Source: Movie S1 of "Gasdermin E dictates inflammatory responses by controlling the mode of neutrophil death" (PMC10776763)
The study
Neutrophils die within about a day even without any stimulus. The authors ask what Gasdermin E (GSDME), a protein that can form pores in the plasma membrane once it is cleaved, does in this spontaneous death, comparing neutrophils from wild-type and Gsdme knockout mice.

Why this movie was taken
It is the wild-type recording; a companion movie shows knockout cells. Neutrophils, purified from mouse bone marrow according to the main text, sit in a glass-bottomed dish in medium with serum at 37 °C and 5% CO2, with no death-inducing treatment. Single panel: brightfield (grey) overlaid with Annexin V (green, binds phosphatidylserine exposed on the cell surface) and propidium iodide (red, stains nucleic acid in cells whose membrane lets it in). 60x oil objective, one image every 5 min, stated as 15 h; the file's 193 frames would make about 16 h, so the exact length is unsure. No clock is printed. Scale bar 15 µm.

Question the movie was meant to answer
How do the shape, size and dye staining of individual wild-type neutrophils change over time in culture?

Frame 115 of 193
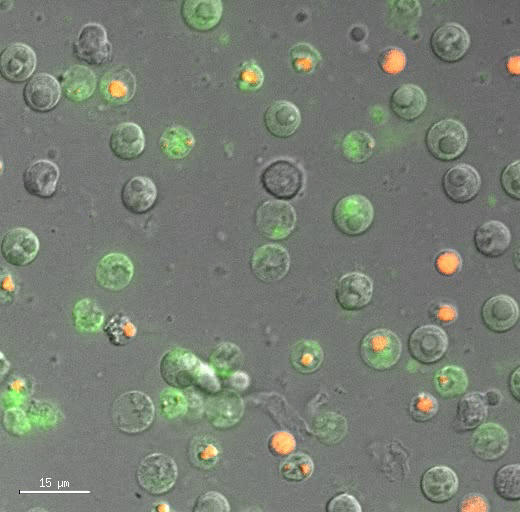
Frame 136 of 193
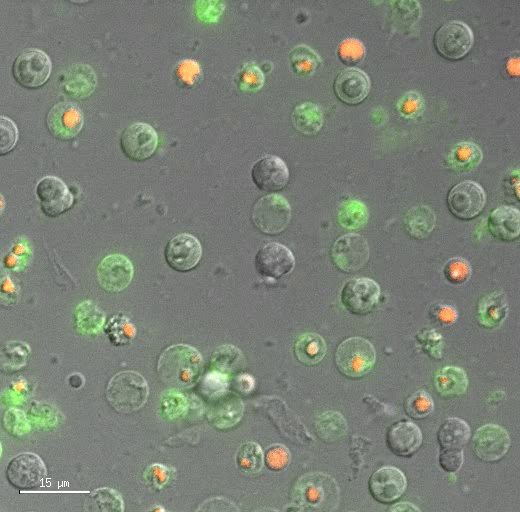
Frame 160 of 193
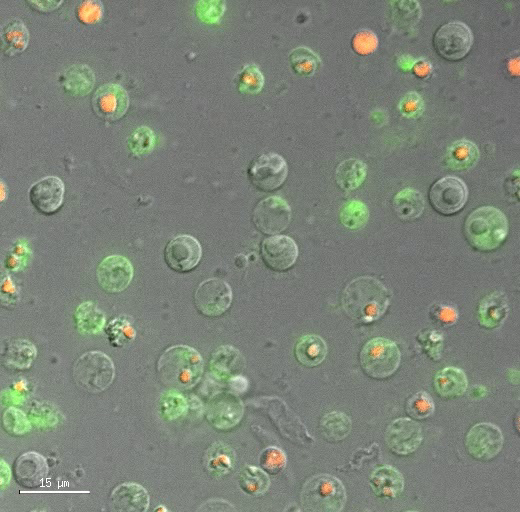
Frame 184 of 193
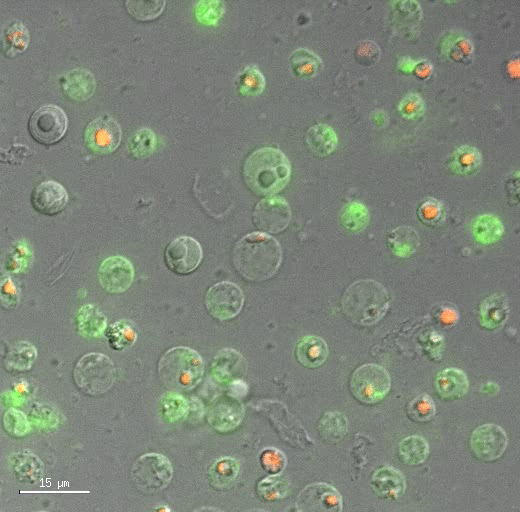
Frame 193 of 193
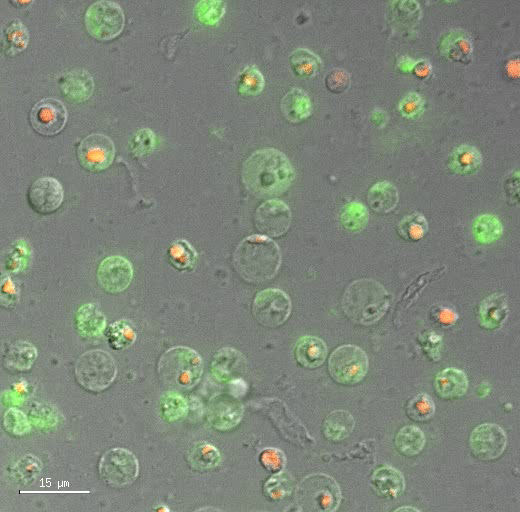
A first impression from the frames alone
A metastable state of compact nucleus, intact barrier and weak or absent phosphatidylserine that can last 5-6 h. Frames: a core is sharp in the first cell at frames 110-116. A cell of the same appearance, partly leaving the field near frames 160-165, holds it until frame 187; PI stains that core from frame 190. The second cell holds a core from about frame 115-121 and shows a second rounded mass at frames 171 and 184-187; after collapse at frame 189, PI marks two masses. The match between masses before and after lysis supports the core being the nucleus. Inference: nuclear condensation is uncoupled from rupture and from strong phosphatidylserine exposure, perhaps by slow executioner activity, a pore-repair balance or a separate rupture trigger. The loss of lobes also resembles nuclear rounding before NET release, but no NET is visible.

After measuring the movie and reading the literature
Dying neutrophils wait hours before bursting
In this wild-type movie, 13 followed neutrophils rounded up around one or a few compact balls, kept dye out for about 1.3 to 6.6 hours (ten ended in collapse or lysis, and in seven of these a dye then stained the balls as nuclear material), which looks like ordinary apoptosis ending in secondary necrosis.

What cannot be tested comes first. The movie has no live DNA dye, caspase reporter or second PS probe, its green channel looks clipped, and the knockout comparison gave no reliable difference. Cause and mechanism are therefore untested.

The observation holds. The first cell, at the left edge, carries a round core from about frame 109, is wholly out of view for at most four frames in a row, and returns with the same size, place and darkness. At 188 its core darkens and from 190 PI fills it. The second cell enters at 119, is tracked almost without gaps, changes from two or three masses to one large core plus a small one, and collapses at 189; PI then marks one large and one small mass. Their waits are about 6.6 h (if the first is a single cell) and at least 5.8 h.

The interpretation is only partly right. Thirteen core-bearing wild-type cells, the two included, could be followed; ten ended in collapse or lysis, after 16 to about 79 frames, with a median of about 3.3 h. Waits of 5-6 h are thus the long end: 3 of 13. PI marked the masses in 7 of the 10 endings, which supports a condensed nucleus there; in the other 3 no PI appeared, which counts against a uniform reading. Ten of 13 cells, the second cell among them, were above baseline in Annexin V; 3 of 13 were near it. That darkness is hard to read: the early green floor is exactly zero, and the first cell stays dark even after opening, while two others brighten on rupture. Core and Annexin V appeared close together in 4 tracks, but clearly not in all.

Movie S2 has the same kind of cell: 8 tracks, 5 endings, only 1 with clear PI. Its waits looked shorter with all cells (p = 0.08-0.09) but not after removing uncertain ones (p = 0.16-0.34), so I claim no difference. It also contains puffed ghosts resembling the 'lytic' examples of Fig. 1b, which weakens it as a control; I cannot say how those panels were chosen.

The paper already shows the state in the apoptosis rows of Fig. 1b, and Fig. 2b-c plots AV+PI+ cells as apoptotic cells undergoing secondary necrosis; Figs S3 and S5 add only fixed times. PI-excluding apoptotic neutrophils that later become permeable were described in 2005. What is left as new is a 5-min timing in 13 cells of one movie and three near-dark cells. I read this as ordinary apoptosis ending in secondary necrosis, about 80% likely.

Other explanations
(1) A distinct metastable state with condensation uncoupled from PS exposure: about 10%. For: 3 of 13 cells near baseline. Against: a continuum of levels, a display that looks clipped, and C1 dark even when open. Needs unclipped channels and a second PS probe; cannot be run.
(2) C1 is another cell type or maturity stage: 15% for C1 alone; no marker.
(3) The core is a vacuole: below 5% in the 7 PI-marked cells; open in the other 6, above all T137, whose ball vanishes without PI.
(4) C1 swapped at the field edge: about 7%.
(5) NET precursor: about 3%; PI stays compact in C1 and C2 and no extruded DNA is seen. No citrullination or PAD4 test.
(6) GSDME sets the wait: not supported, but not excluded. The prediction, a longer wait in the knockout, was not seen: log-rank permutation p = 0.08-0.09 in the direction of SHORTER waits with all cells (13 against 8), weakening to 0.28 without cells already core-bearing when first seen, 0.34 when the inferred track link is also undone, and 0.16 without C1 and C2. I claim no difference. The end points also differ (PI in 7 of 10 against 1 of 5), and Movie S2 contains puffed ghosts that resemble the 'lytic' examples in Fig. 1b, so it may not be a clean knockout control.

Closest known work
Nearest is the source, PMC10776763 (opened): Fig. 1b shows the same core-bearing, PI-free cell turning PI positive, at 2 h spacing; it differs only in having no measured wait.
PMC1177984 (opened passages): human neutrophils aged 20 h include Annexin V-positive, PI-excluding apoptotic cells and later permeable ones with nuclear loss; same sequence by flow and fixed images, no single-cell waits in the passages read.
PMC11725587 (review, opened passages): nuclear condensation and PS exposure as classical features of neutrophil death, plus lytic death; no timings in the passages read.
PMC12697764 (opened, first part): in HeLa and CD10 cells secondary necrosis follows Annexin V by many hours, and GSDME loss does not change its kinetics; different cells and trigger.
PMC5216131, PMC8720079, PMC6288192: search openings only, not opened; the first two give GSDME a role in secondary necrosis, the third argues against early onset.
Left as new: only 5-min single-cell waits for 13 cells in one movie, and 3 near-dark cells that the display cannot resolve.

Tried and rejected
Duplicate or frozen frames: none (minimum frame difference 7.3 in S1, 7.1 in S2). Cell swap for C2: rejected by near frame-by-frame tracking. Global Annexin V exhaustion: not supported, since T104 and C2 still gained signal late. Knockout waits shorter than wild type: p = 0.08-0.09 with all cells did not survive sensitivity checks (0.16, 0.28, 0.34), so dropped. 'PI fills the same masses in every ruptured cell': rejected, 7 of 10 in S1 and 1 of 5 in S2. 'Condensation and PS exposure are always coupled': rejected, clear in 4 tracks only. Limits: Hough tracks include debris and switches (T74 before frame 82, T85 after 113); waits are by eye, about +/-2 frames; four S1 waits (C1, C2, T77, T136) and one S2 wait (T67) are lower bounds entered as events; one S2 wait (35 frames) joins two tracks by inference. Six literature searches on neutrophil death, secondary necrosis or Annexin V found no paper timing this interval, but they cover titles and abstracts only.

